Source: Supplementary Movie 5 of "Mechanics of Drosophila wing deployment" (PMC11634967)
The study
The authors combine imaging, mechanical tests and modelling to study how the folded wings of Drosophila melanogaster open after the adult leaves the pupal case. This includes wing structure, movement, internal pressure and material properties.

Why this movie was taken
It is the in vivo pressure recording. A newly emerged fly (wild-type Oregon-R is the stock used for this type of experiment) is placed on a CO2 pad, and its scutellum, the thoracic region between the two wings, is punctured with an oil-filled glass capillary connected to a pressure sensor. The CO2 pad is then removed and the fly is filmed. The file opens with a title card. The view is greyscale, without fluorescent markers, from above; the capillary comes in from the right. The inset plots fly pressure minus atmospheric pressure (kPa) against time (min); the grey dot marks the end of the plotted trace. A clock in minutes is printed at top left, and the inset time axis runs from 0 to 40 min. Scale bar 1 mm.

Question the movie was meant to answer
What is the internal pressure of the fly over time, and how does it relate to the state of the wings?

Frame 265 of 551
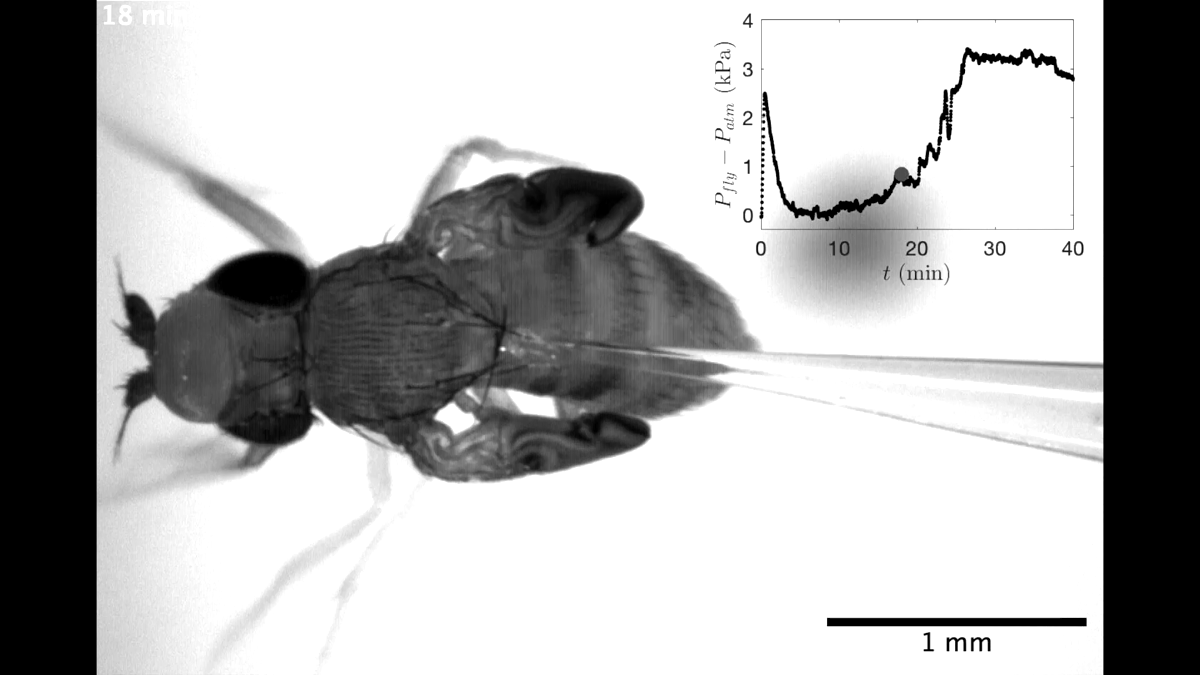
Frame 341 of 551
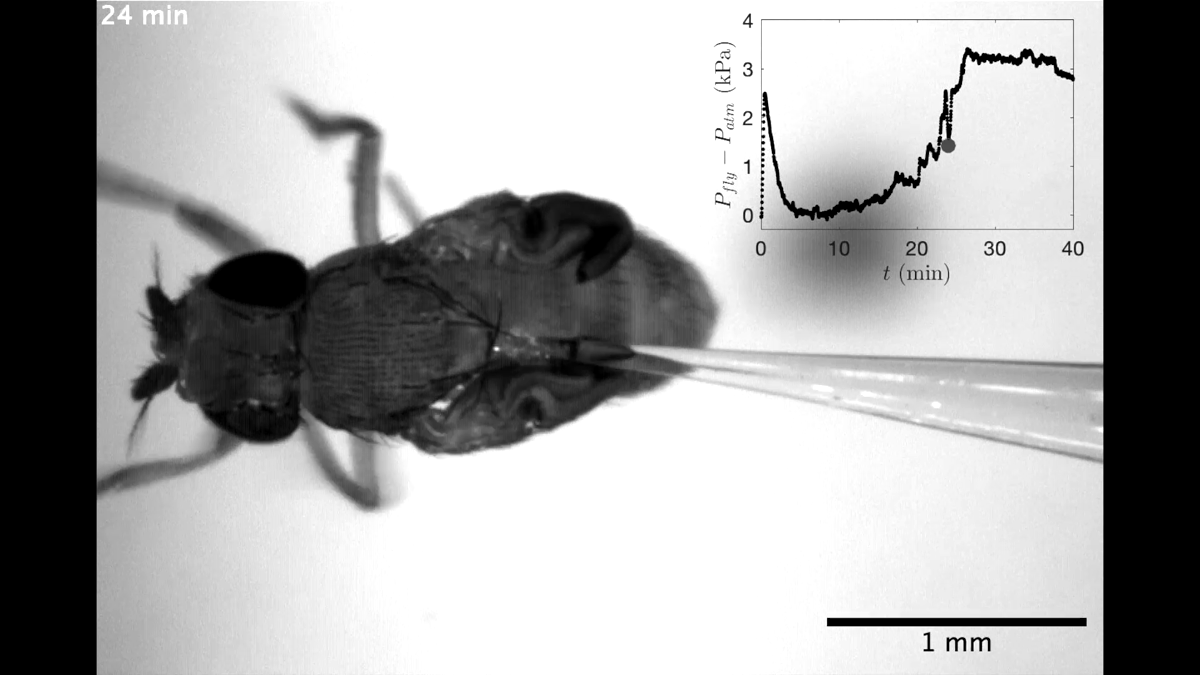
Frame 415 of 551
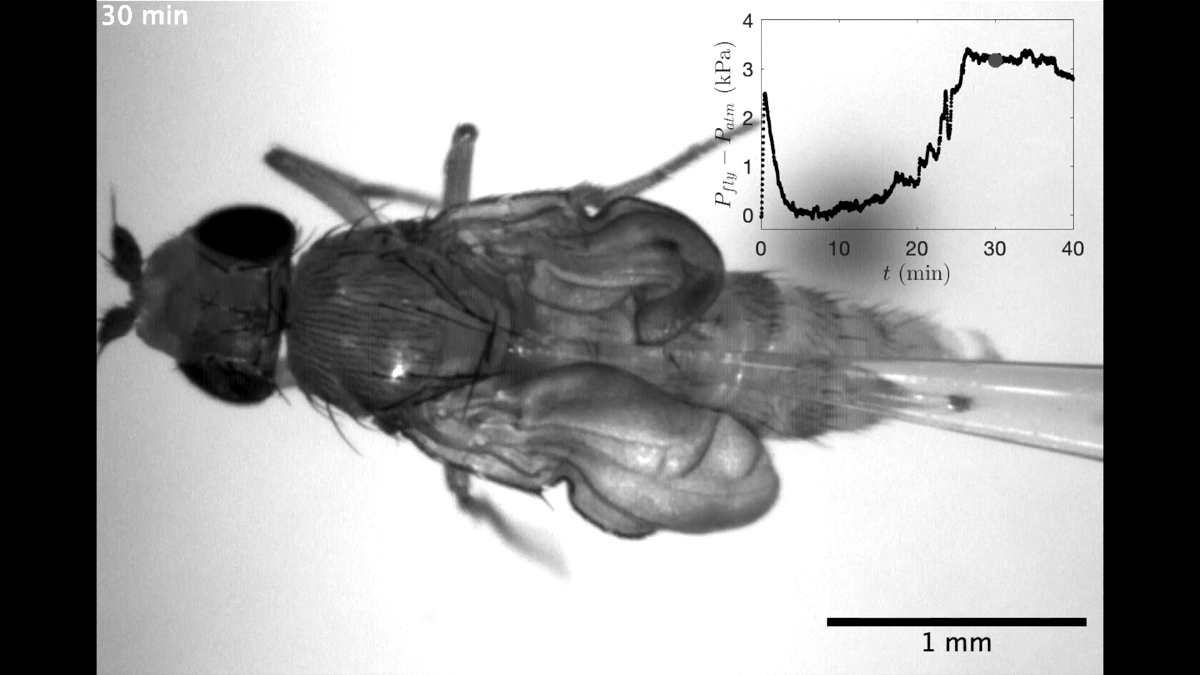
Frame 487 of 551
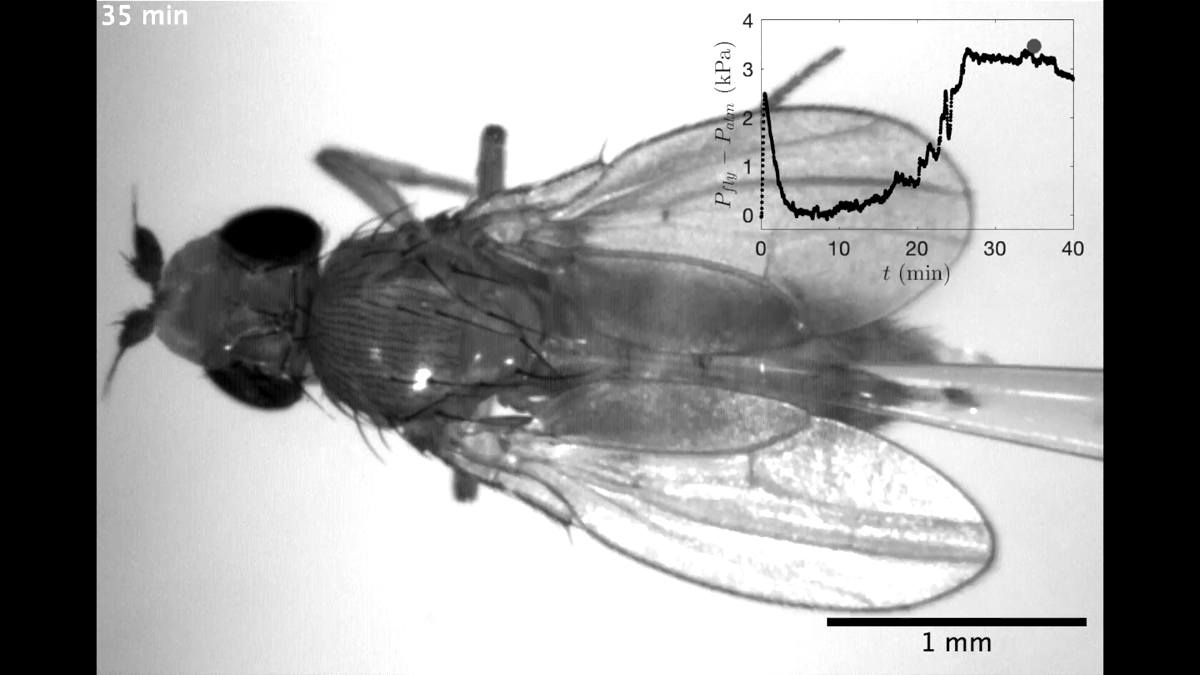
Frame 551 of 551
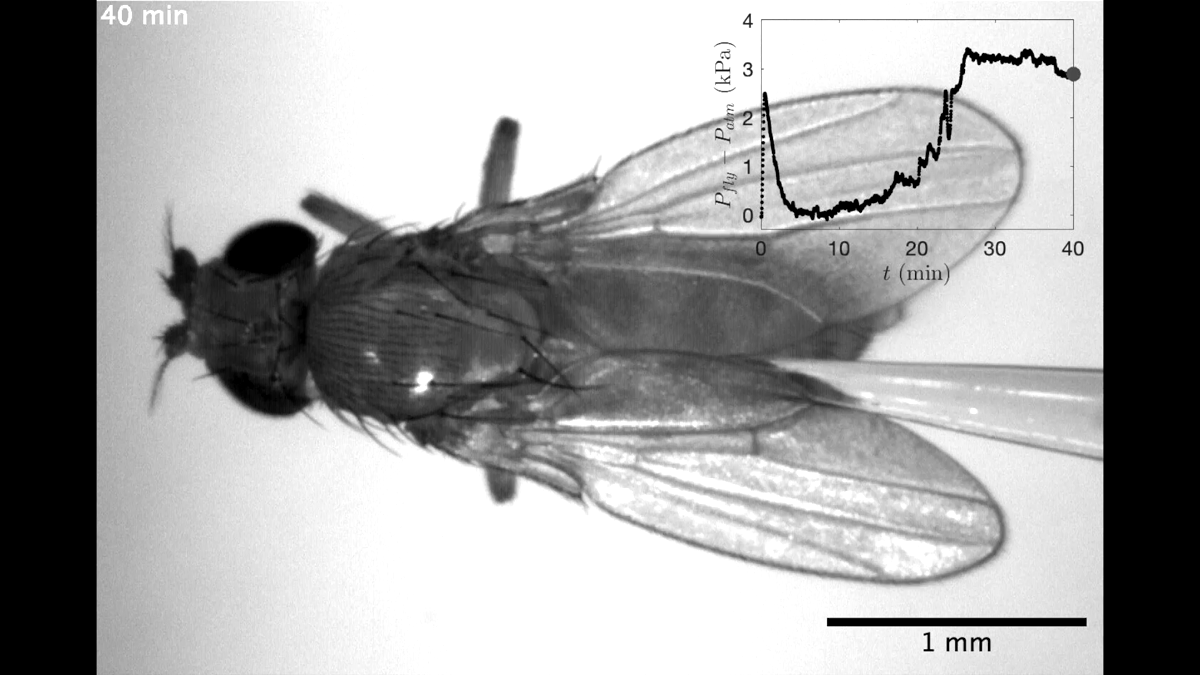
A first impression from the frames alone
Body pressure stays nearly clamped while large compartments expand. The trace stays near 3.2–3.4 kPa from about 26 to 37 min while both wings open, the abdomen remains long and the scutellum rounds out. A closed, stiff reservoir would show a drop as fluid enters new space. No lasting drop is visible, so the fly may be regulating pressure through muscle tone or further air swallowing, or the gut air may be a compliant store. The volume moved into the thin wings may also be too small to matter. The mechanism is inferred.

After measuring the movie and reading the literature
Fly's body pressure holds steady while wings open
While one newly emerged fruit fly opened its wings, its body pressure stayed close to 3.2 kPa for about 11 minutes, as it was flat in 3 of the 4 flies the authors plot; they already report this, and what holds the pressure steady is untested.

A newly emerged fly opens its wings by pushing blood into them. The first reader noticed that body pressure hardly changes meanwhile. In this one fly that is correct. The printed trace averages 3.22 kPa from about 26 to 38 min, with a spread of 0.06 and almost no slope, then steps to about 2.9. The lower wing's projected area grows from about 0.2 to 1.1 mm2 between clock minutes 29 and 35.

Some results limit this. There is one new picture per minute, and the moving dot runs about 1.25 min behind the curve. The paper's own stretch curve for this fly has made roughly 44% of its rise by plateau onset, so not all of the opening is at constant pressure by that measure. One of the four plotted flies opens near 1 kPa on an uneven trace; three are flat.

The finding is the paper's own. The text says wings deploy at constant pressure, Fig. 1d shades it, Fig. 4d plots stretch rising at nearly one pressure, and Supplementary Fig. 13 includes this fly.

What keeps pressure flat is untested. The decisive tests, a volume step in live and paralysed flies or a muscle recording, are not in these data. The one available test was whether abdomen length follows pressure. After 28 min it does not: 13 images, rho 0.17 with the curve and 0.37 with the dot, neither significant. The abdomen is not shorter at 39 min, when the curve has already stepped down. I had read the opposite by eye and withdraw it. With nearly constant pressure the test is weak, and length is not volume.

An estimate helps more with the rivals. From the paper's wing thickness and assumed areas, both wings take at most 0.05-0.10 uL. Gut gas only slightly above atmospheric pressure is barely compressed, so in a stiff body losing that volume would cost several kPa. This disfavours gut air alone, and a stiff body with negligible wing volume. Muscle tone with swallowed air, named by the authors, remains my first choice at about 45%; a passive soft wall is next at 25%. The probe's motorised syringe, whose use during recording is not described, stays open at 15%. Saturation is excluded.

Feedback control is possible, at about 10%, but neither shown nor excluded. As a finding this is already published, and I score it low.

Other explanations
1. Passive soft body wall, balloon-like: about 25%. Fits abdomen length changing at constant pressure; no pressure-volume curve exists.
2. Probe holds the pressure: about 15%. A motorised syringe controls volume and the meniscus is tracked; how the syringe was driven during recording is not stated. Against: bumps and steps in this trace, and collapse to near zero in 2 of 4 flies.
3. Gut air as a purely passive store in a stiff body: about 5%. Losing 0.07 uL with 0.3-1 uL of gas would cost about 7-20 kPa; holding the fall to 0.12 kPa needs about 60 uL of gas. Gas volumes are assumed and wing volume is an upper bound, but a tenfold smaller volume still needs about 6 uL.
4. Wing volume too small to matter in a stiff body: about 5%, by the same sum.
5. Sensor saturation: excluded for this trace. It exceeds its plateau mean, and other flies plateau at other levels up to 3.5 kPa.
The remainder is mixtures.

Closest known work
Nearest, opened: PMC11634967 (source). Same fly, same observation, same proposed actors. Nothing of the observation is left as new; left over are only the volume estimate, the dot delay and the weak length-pressure test.
PMC10113369 (cicada; opened by keyword): wings filled with haemolymph, wing mass followed over time; no pressure trace in the passages read. It cites Elliott 1981 on locust cuticle and internal pressure at ecdysis (not opened, a lead).
PMC10671814 (fly thorax at eclosion; opened by keyword): anatomy, no relevant pressure passage.
PMC6465363 (beetle haemocoel pressure and abdominal movement) and PMC8776771 (moth MRI): abstracts only.

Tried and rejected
My earlier statement that the abdomen shortens when pressure steps down: withdrawn after measuring; the step precedes the shortening at 40 min on the curve.
Dark-pixel areas: unusable, wings turn transparent; replaced by outlines.
First trace calibration: erased parts of the trace under dots, and a fit failed; replaced by a median image.
Speck in the capillary: moves with the abdomen tip, so not used as a flow marker.
Searches found no open paper testing pressure clamping during wing opening.

